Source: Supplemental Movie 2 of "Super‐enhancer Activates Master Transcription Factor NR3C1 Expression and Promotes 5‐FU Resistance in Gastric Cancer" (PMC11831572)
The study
The authors map super-enhancers in human gastric cancer cells that differ in sensitivity to the drug 5-fluorouracil, and study the transcription factor NR3C1 (the glucocorticoid receptor), including how the protein is distributed and behaves inside the nucleus.

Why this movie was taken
It belongs to the live imaging of NR3C1 in cells. Cells, most likely the HS-746T gastric cancer line used in the matching figure, express NR3C1 fused to the red fluorescent protein mCherry. Red is mCherry-NR3C1; black is little or no signal. There is one panel, apparently a strongly magnified, pixelated crop, probably within a nucleus, with black side borders. No drug treatment or photobleaching is stated for this movie. The frames shown carry no clock or scale bar; frame interval and scale are not stated.

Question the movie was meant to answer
How is NR3C1 protein distributed in the nucleus of a living cell, and does that distribution change over time?

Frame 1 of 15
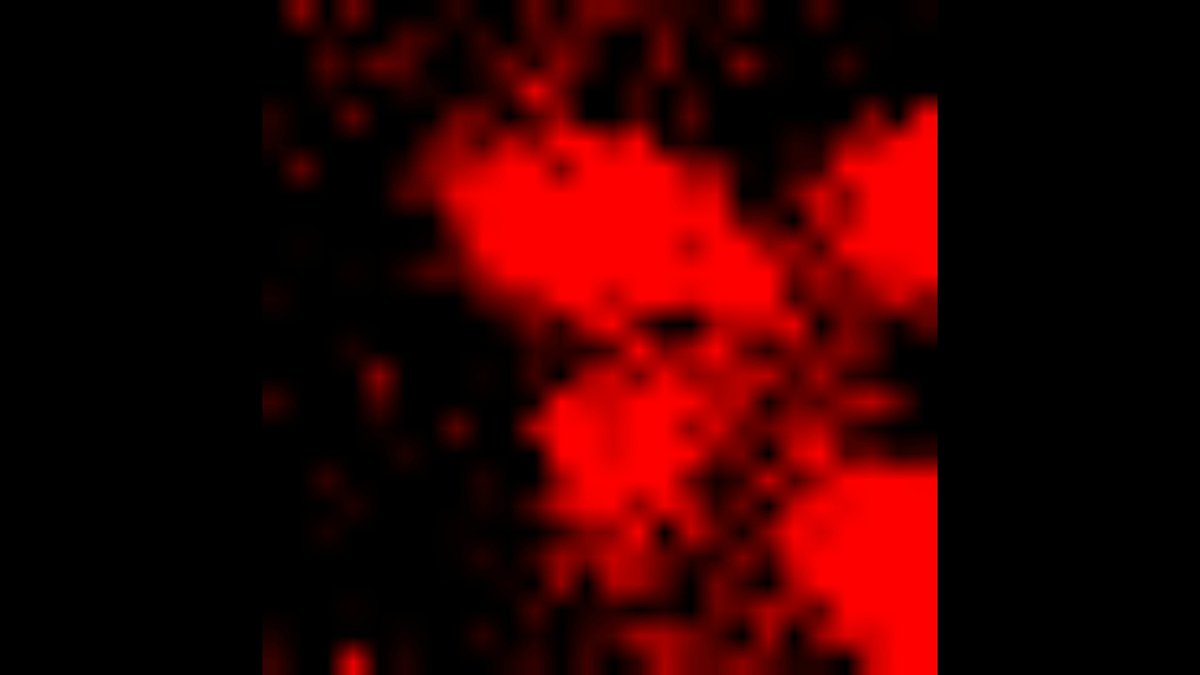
In this cancer cell, NR3C1, the glucocorticoid receptor, is concentrated into a few dense domains rather than spread evenly. From other work, the receptor without hormone sits largely in the cytoplasm with Hsp90-type chaperones. Hormone binding drives it into the nucleus, where it binds DNA response elements for only seconds at a time (PMC5482060) and recruits coactivators such as Mediator and p300. In human U2OS cells, activated receptor first needs chromatin sites and then gathers into liquid-like foci that contain Mediator. There the ligand-binding domain is essential, while the disordered N-terminal region only helps to stabilise the foci (PMC7268505). Super-enhancers, where binding sites and cofactors are crowded, are plausible places for such gathering.

The mCherry tag reports where the receptor accumulates: one large elongated domain, a smaller, less uniform one beside it, and two more cut off by the crop. A grainy, intermediate signal lies between the domains, probably a more dilute receptor pool linking or exchanging with them, while the region on the other side is nearly empty, perhaps nucleolus, receptor-poor chromatin or space outside the nucleus. Signal saturation hides concentration differences inside the domains.

A single frame cannot separate liquid-like condensates from receptor bound to fixed chromatin, or from aggregates caused by overexpression. The test is time: liquid-like bodies should fuse, split or round up, whereas chromatin-anchored or solid ones should largely keep their shape. The narrow gap between the two central domains is the place to watch.

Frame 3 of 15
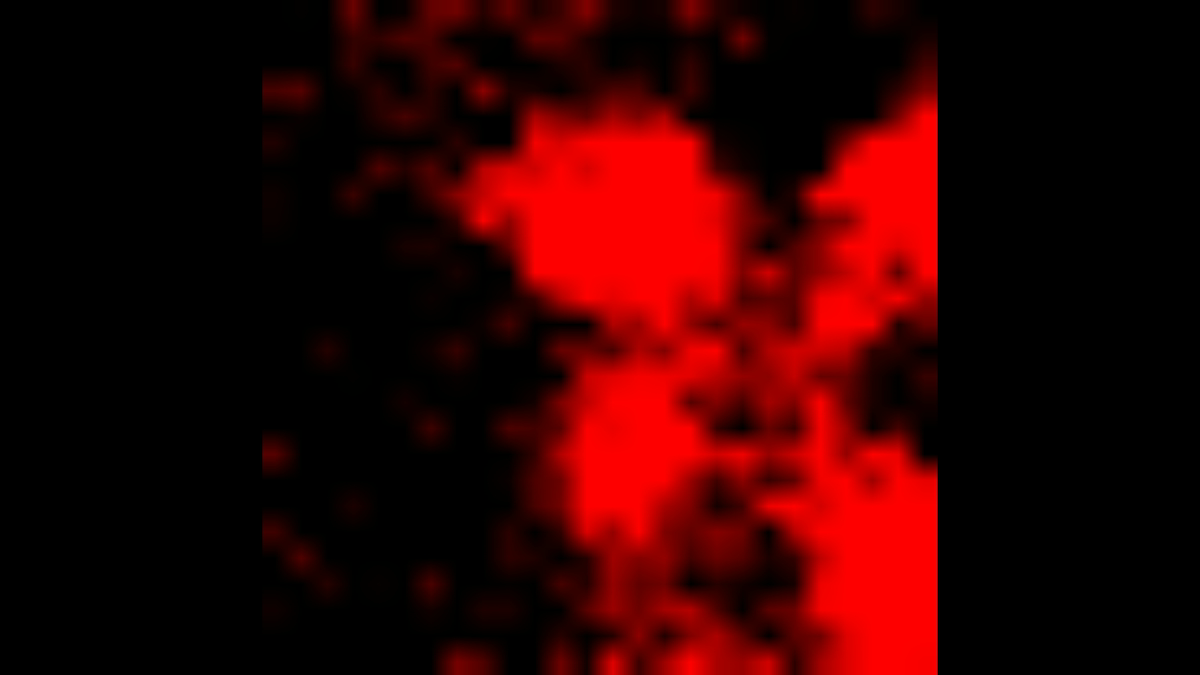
The receptor domains persist, but the largest one is changing shape: over these frames it shortens from a tilted oval into a more compact body, losing the end that reached toward the cropped upper domain. Rounding like this would fit a liquid-like condensate whose surface tension pulls in its extensions. It could equally come from receptors unbinding at that end, from chromatin carrying the domain to a new orientation, or from part of it leaving the focal plane.

The smaller domain first broadens, then narrows and looks more uniform, though saturation and coarse sampling make its edge uncertain. mCherry-NR3C1 bridges the gap between the two, first at one dense point and then through weaker, more diffuse signal that has not gone by the current frame. The domains stay distinct, so I would not call this fusion.

The cropped upper domain meanwhile sends an extension toward the cropped lower one, and the receptor signal between them strengthens. The rest of the grainy signal reshuffles from frame to frame, which fits a mobile dilute pool but could be largely detector noise. So far, the pattern favours lasting domains with changeable borders over rigid aggregates, without proving liquidity.

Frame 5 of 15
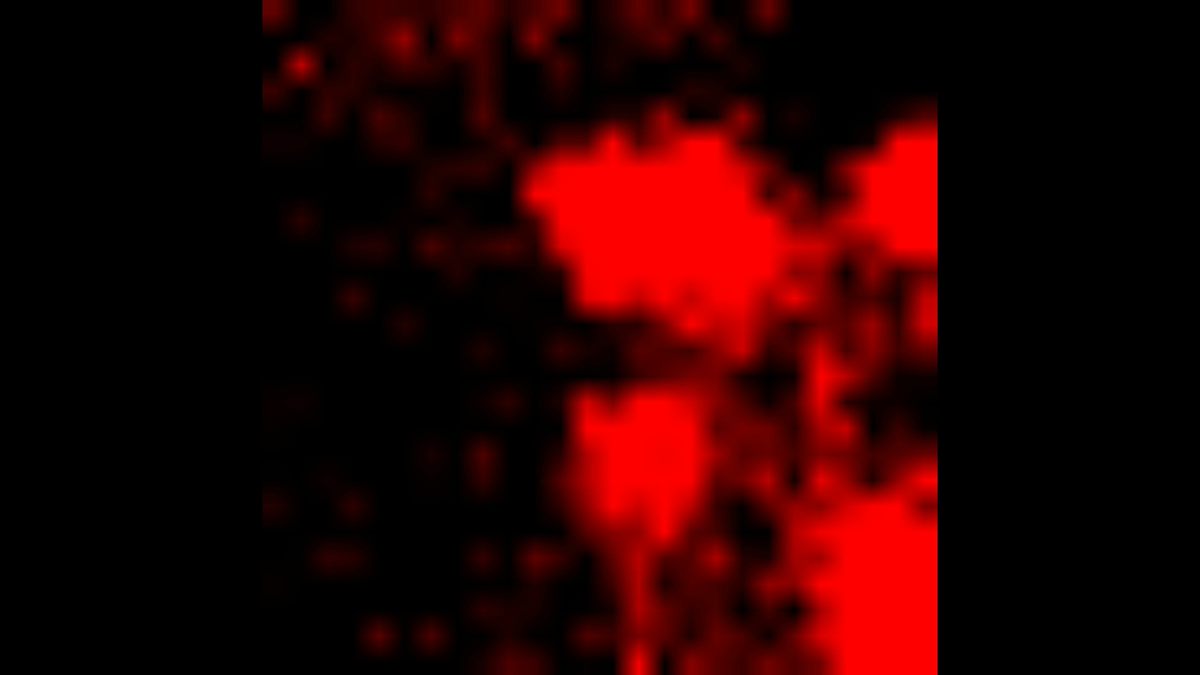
The largest NR3C1 domain does not go on rounding up. It loses its small projection on the receptor-poor side and fills in toward the cropped upper domain, ending angular and somewhat elongated. This weakens my earlier suggestion of surface-tension rounding, since a simple droplet should not become less compact again. Receptors could be unbinding at one border and binding at another, or chromatin could be carrying the domain. All the domains step the same way between frames 3 and 4, so part of the change is probably drift of the nucleus, cell or stage, and the shrinkage of the two cropped domains may be loss past the crop edge.

The total receptor signal falls by about an eighth in that same step, and the pool between the domains thins with it. The loss from the crop explains some of this; a small change of focus could explain the rest. The bridge between the cropped domains largely disappears.

The smaller domain briefly becomes broader and patchier, then is compact again and about a quarter smaller in outline. It remains separate from the largest domain across a clearer gap. Only intermediate mCherry-NR3C1 signal links the largest domain to the upper one, so fusion is not shown. The domains persist while their borders vary, which is also compatible with chromatin-anchored receptor clusters.

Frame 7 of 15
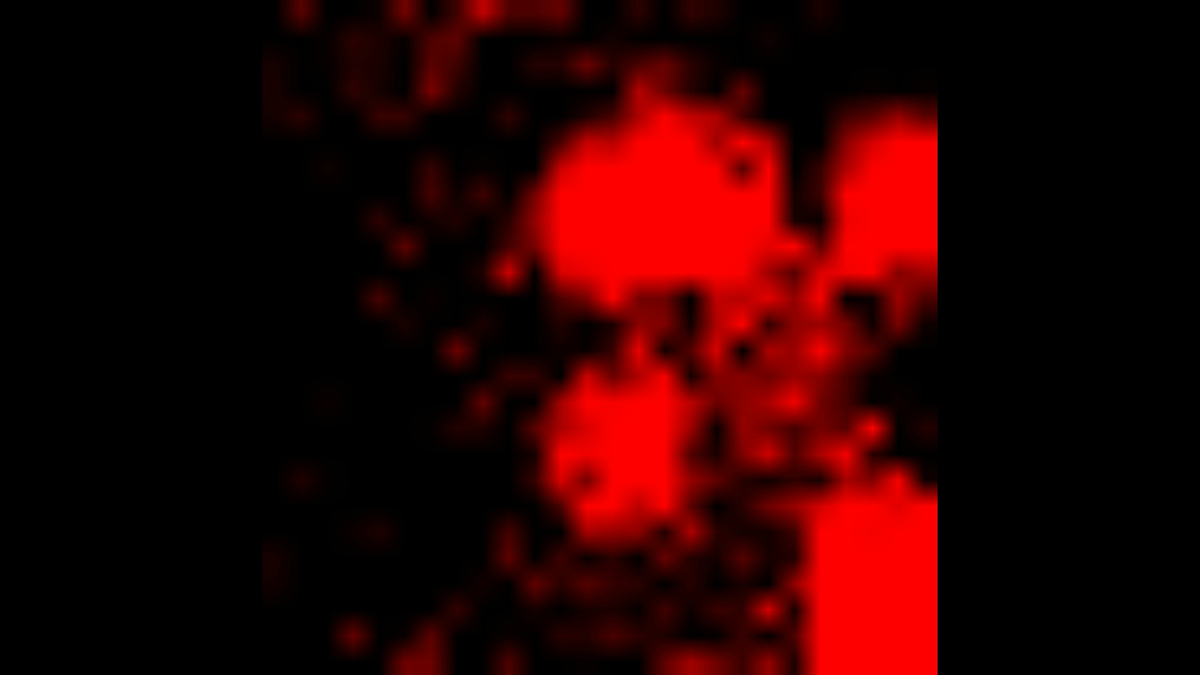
The NR3C1 domains keep their identities, and much of their movement is probably shared. The large domain, the smaller one and the cropped upper one all shift slightly the same way, and more of the cropped domains now lies inside the crop. That supports loss past the crop edge, rather than receptor release, as the reason they seemed to shrink earlier. Drift of the nucleus, cell or stage would explain it.

Beyond drift, the largest domain loses its pointed corner and its extension toward the smaller one, becoming more compact again. Reversible changes like this fit receptors exchanging at a labile border, or flexing chromatin, better than steady relaxation of a droplet.

mCherry-NR3C1 briefly links the two central domains along one side, then the link breaks into grains. Dilute receptor could occupy this gap, but contact without merging is not fusion. Isolated dim spots inside the domains are pixel-sized, so they are probably noise rather than receptor-free cavities.

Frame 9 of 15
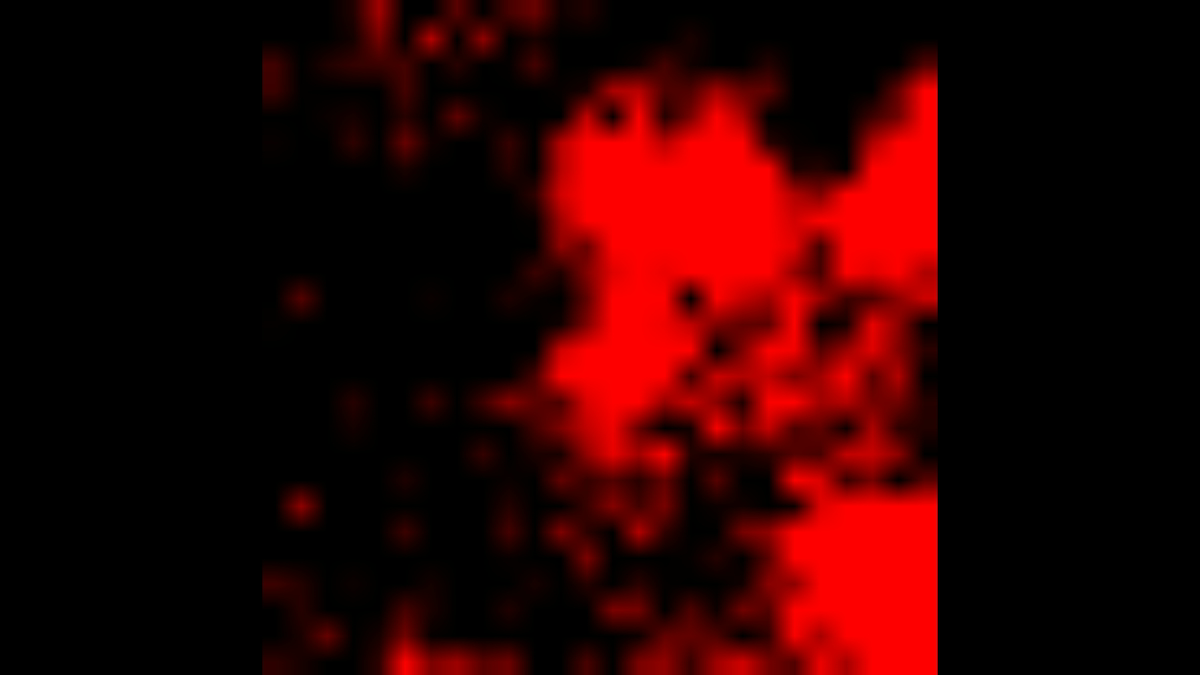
The two central NR3C1 domains now join, the first sign in this movie that they might fuse. The smaller domain first becomes patchier and dimmer while still separate, then in a single frame step a broad, dense neck of mCherry-NR3C1 replaces the gap. Its far end has retreated toward the largest domain while the cropped lower domain holds its place, so shared drift alone does not explain the contact. A narrower link also forms between the largest and cropped upper domains.

Multivalent receptor and coactivator contacts could pull condensates together this way. Alternatively, moving chromatin could have brought two receptor clusters into contact, receptor could have filled the gap between them, or the domains could overlap at different depths, with saturation hiding a remaining boundary. The joined body is still waisted, and this is only one frame of contact. Lasting union followed by rounding would support liquid-like coalescence, whereas separation would favour transient contact.

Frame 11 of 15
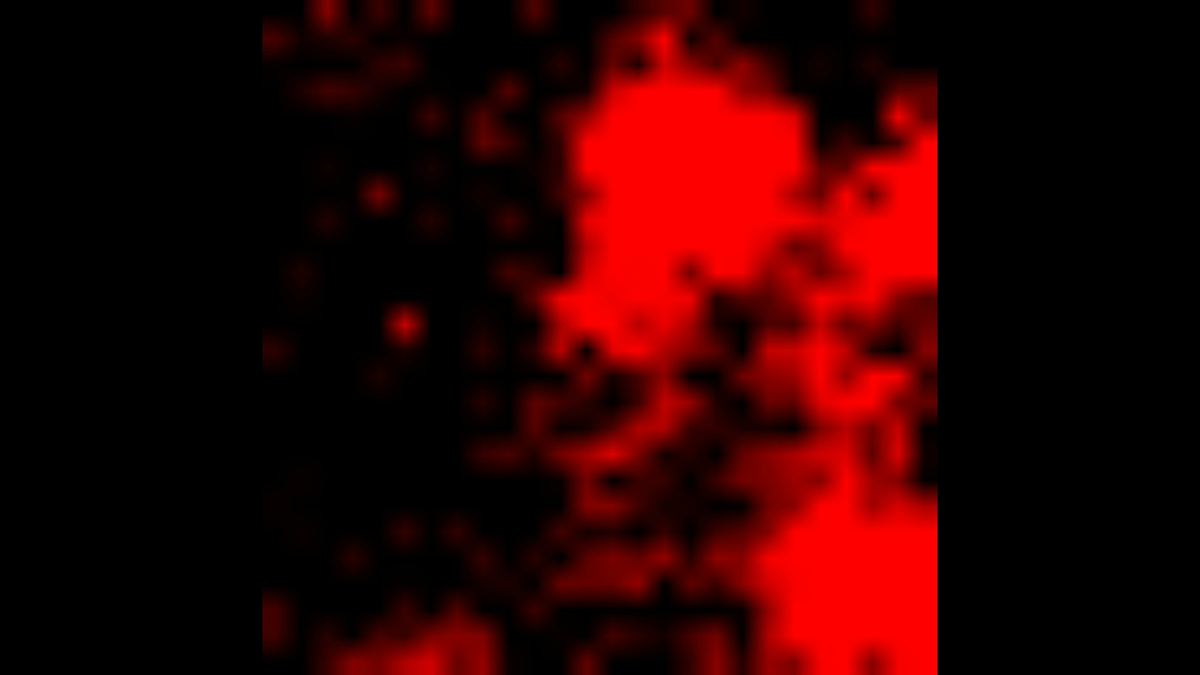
The union of the two central NR3C1 domains lasts, which makes coalescence more likely than a passing contact. Their neck neither breaks nor clearly narrows while the smaller domain turns patchy, and by the current frame it is about one and a half times as wide. The smaller domain is now a short stub on the larger one, its far end having drawn back and left weak, grainy mCherry-NR3C1 behind. The joined body still covers about the same area as the two domains did just before contact, so no large loss of receptor needs to be assumed yet, although saturation prevents a check on the amount. A liquid-like condensate would behave this way, as surface tension shortens the joined body and receptor-coactivator contacts rearrange.

One feature fits less well. The larger domain's far border has advanced away from its partner by roughly a fifth of its width, and the cropped domains show no matching shift. Two droplets pulled together only by their own surface tension should approach each other, so moving chromatin may be dragging the joined body, or receptor may be leaving one end and binding at the other.

The cropped upper domain keeps only a thin, uneven link to the largest one, so contact there has not led to merging. Between the two cropped domains, receptor signal strengthens into a partial, still grainy bridge, not fusion.

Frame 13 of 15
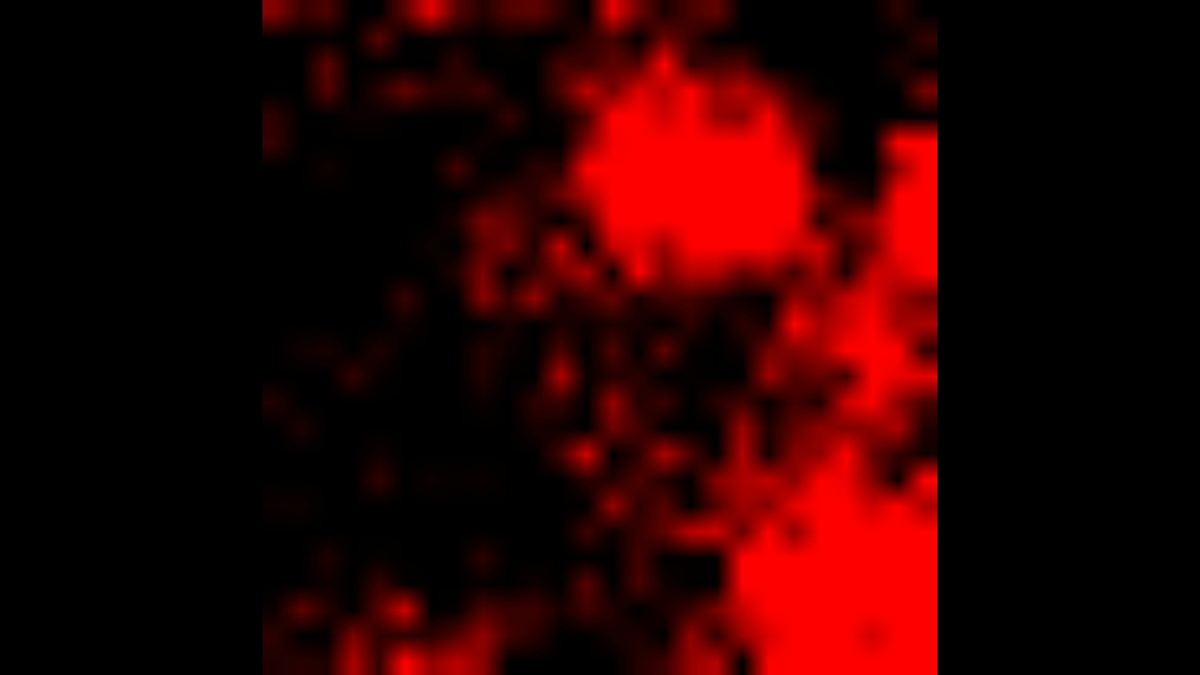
The two central NR3C1 domains have become one compact body, the sequence that liquid-like coalescence would give: contact, neck, shortening, a single body. The stub left by the smaller domain is gone within one frame step, and the joined area falls by about a quarter. The remaining body is nearly round in outline, though its densest part is wider than tall. Roundness adds little, because the largest domain was almost as round just before contact.

The body is no larger than the largest domain was before. Complete absorption would enlarge its outline by only about a tenth if both were spheres, which the frame-to-frame variation would hide. Absorption therefore remains possible. So does dispersal or loss of focus, since grains of intermediate mCherry-NR3C1 remain near the smaller domain's old site at frame 12 and then fade. Bleaching alone is unlikely, because the cropped lower domain widens by about a quarter over the same steps and advances toward the site the smaller domain has left. It could be gaining receptor or moving into the crop.

The link to the cropped upper domain thins to weak signal, so that contact was transient, and the visible part of the upper domain shrinks to well under half. Between the two cropped domains the bridge becomes dense at frame 12, then thickens in its middle while its connections weaken, perhaps an early connection rather than fusion.

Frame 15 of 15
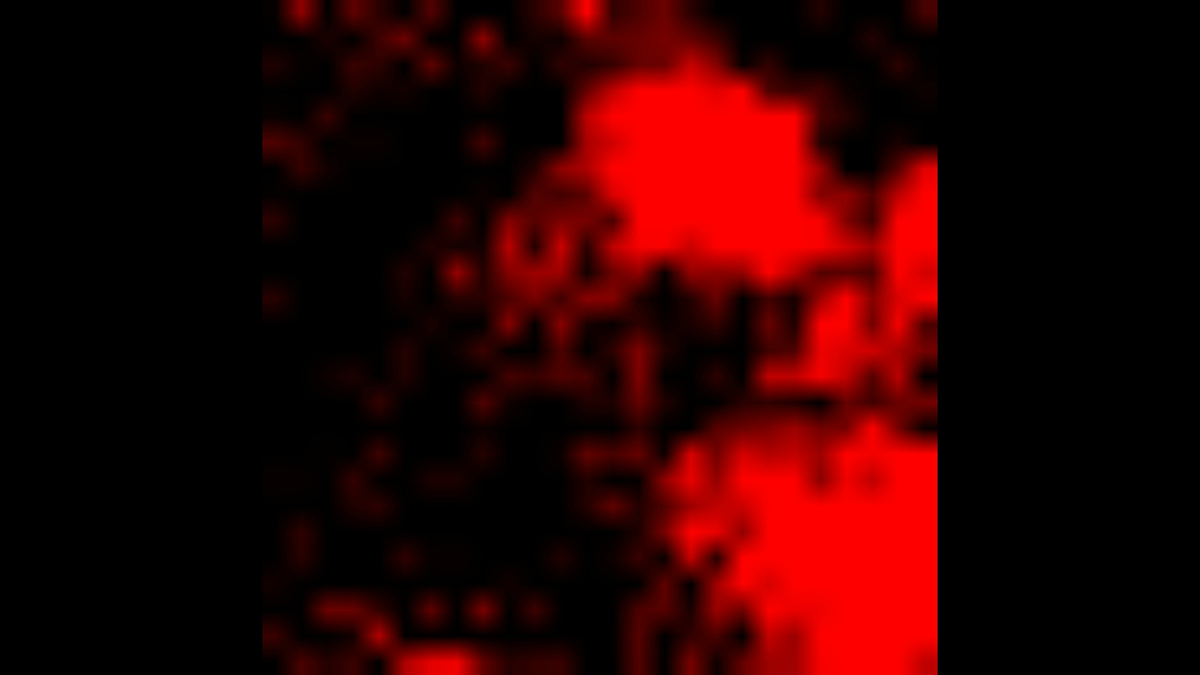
The merged NR3C1 body stays single, with no dense smaller domain re-forming beside it, but its shape is not settled. It becomes angular, then stretches toward the cropped upper domain, where a narrow mCherry-NR3C1 link returns at intermediate strength. A simple droplet that had finished fusing should stay round. Receptor exchange at the border, chromatin tugging on an attached condensate, or a small focus change could all reshape it this way.

The bridge between the two cropped domains also fails to become fusion. It first breaks into grains, some of them trailing from the merged body, then leaves a compact receptor patch near the upper domain, with a receptor-poor gap on the lower domain's side.

The cropped lower domain widens again by about a fifth, with a grainy advancing fringe, and its visible area is now roughly twice what it was at frame 7. Most of the upper domain, in contrast, stays out of view. The lower domain may be recruiting receptor, or more of it may be moving into the crop or focus; the crop prevents a decision.

Overall, NR3C1 occupies lasting dense domains with labile borders, and one pair apparently merged. That fits dynamic condensates, but saturation and coarse sampling leave partial dissolution or chromatin-driven clustering possible; photobleaching recovery would test receptor exchange directly.

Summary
The glucocorticoid receptor NR3C1 is a hormone-activated transcription factor. In other work it binds DNA only for seconds at a time (PMC5482060) and, once anchored at chromatin sites, gathers with coactivators into liquid-like foci (PMC7268505). Here mCherry-NR3C1 occupies two central domains and two cropped ones, with dilute, grainy signal between them (frame 1). Through frames 1–8 the central domains stay distinct while their borders change and weaker signal comes and goes between them; part of the movement is probably shared drift. At frame 9 a dense neck joins them. By frame 11 the smaller domain is a stub, and the joined body still covers about the area of the two before contact. The stub disappears in one step at frame 12, leaving one compact body, roundish at first and stretched again by frame 15, with no second domain re-forming. Links to the upper cropped domain come and go, and a bridge between the cropped domains is strongest at frame 12 and broken by frame 14. The visible lower cropped domain roughly doubles from frame 7 to frame 15. Apparent coalescence is the likeliest reading for the central pair, but partial dissolution or chromatin movement could contribute. Frame intervals are unknown, so no rates can be given.

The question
The movie answers this partly. NR3C1 is distributed unevenly, in dense domains with weaker signal between them, and this arrangement changes: frames 1 and 5 show two separate central domains, frame 9 their connection, frame 11 the shortening stub, and frames 12–15 a single body. Most domains persist while their borders vary. The movie does not establish that they are liquid condensates, because saturation hides internal concentration, one focal plane cannot exclude overlap or focus loss, and only one pair merges. The joined body also shifts away from its partner's old site, which surface tension alone would not explain. No nuclear marker is shown, so even the nuclear position rests on the background. Without time or size scales, the speed of fusion and receptor exchange stay unknown.

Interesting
1. The merged body is no larger than the largest domain was before contact (frames 8, 12–15), but this does not decide between absorption and dissolution. If both were spheres, full absorption would enlarge the outline by only about a tenth, within the frame-to-frame variation. Confidence in either is low; unsaturated, calibrated z-stacks could test whether total receptor is conserved.

2. Contact does not always lead to merging: the central pair joins, while the largest and upper domains link at frame 9 but remain distinct at frame 15. In the paper's companion movie, joined NR3C1 domains come apart again in the last three frames, so joining there is not final. Chromatin tethering might hold some domains apart; in simulations of nucleoli the chromatin network hinders merging (PMC8613291). Receptor foci in U2OS cells fused only five times in 48 sequences (PMC7268505). Confidence is moderate for the difference, low for the cause. Labelled super-enhancer loci and DNA-binding-deficient receptor would test tethering.

3. While the smaller central domain vanishes, the lower cropped domain expands and receptor thickens between the cropped domains, with a dense patch there at frame 13 and a compact one at frame 15. Receptor may be redistributing between domains, as when small condensates lose material to larger ones, or domains may be entering the crop or focus. Confidence is low; a wider field, or photoactivating receptor in one domain and following it, could distinguish these.

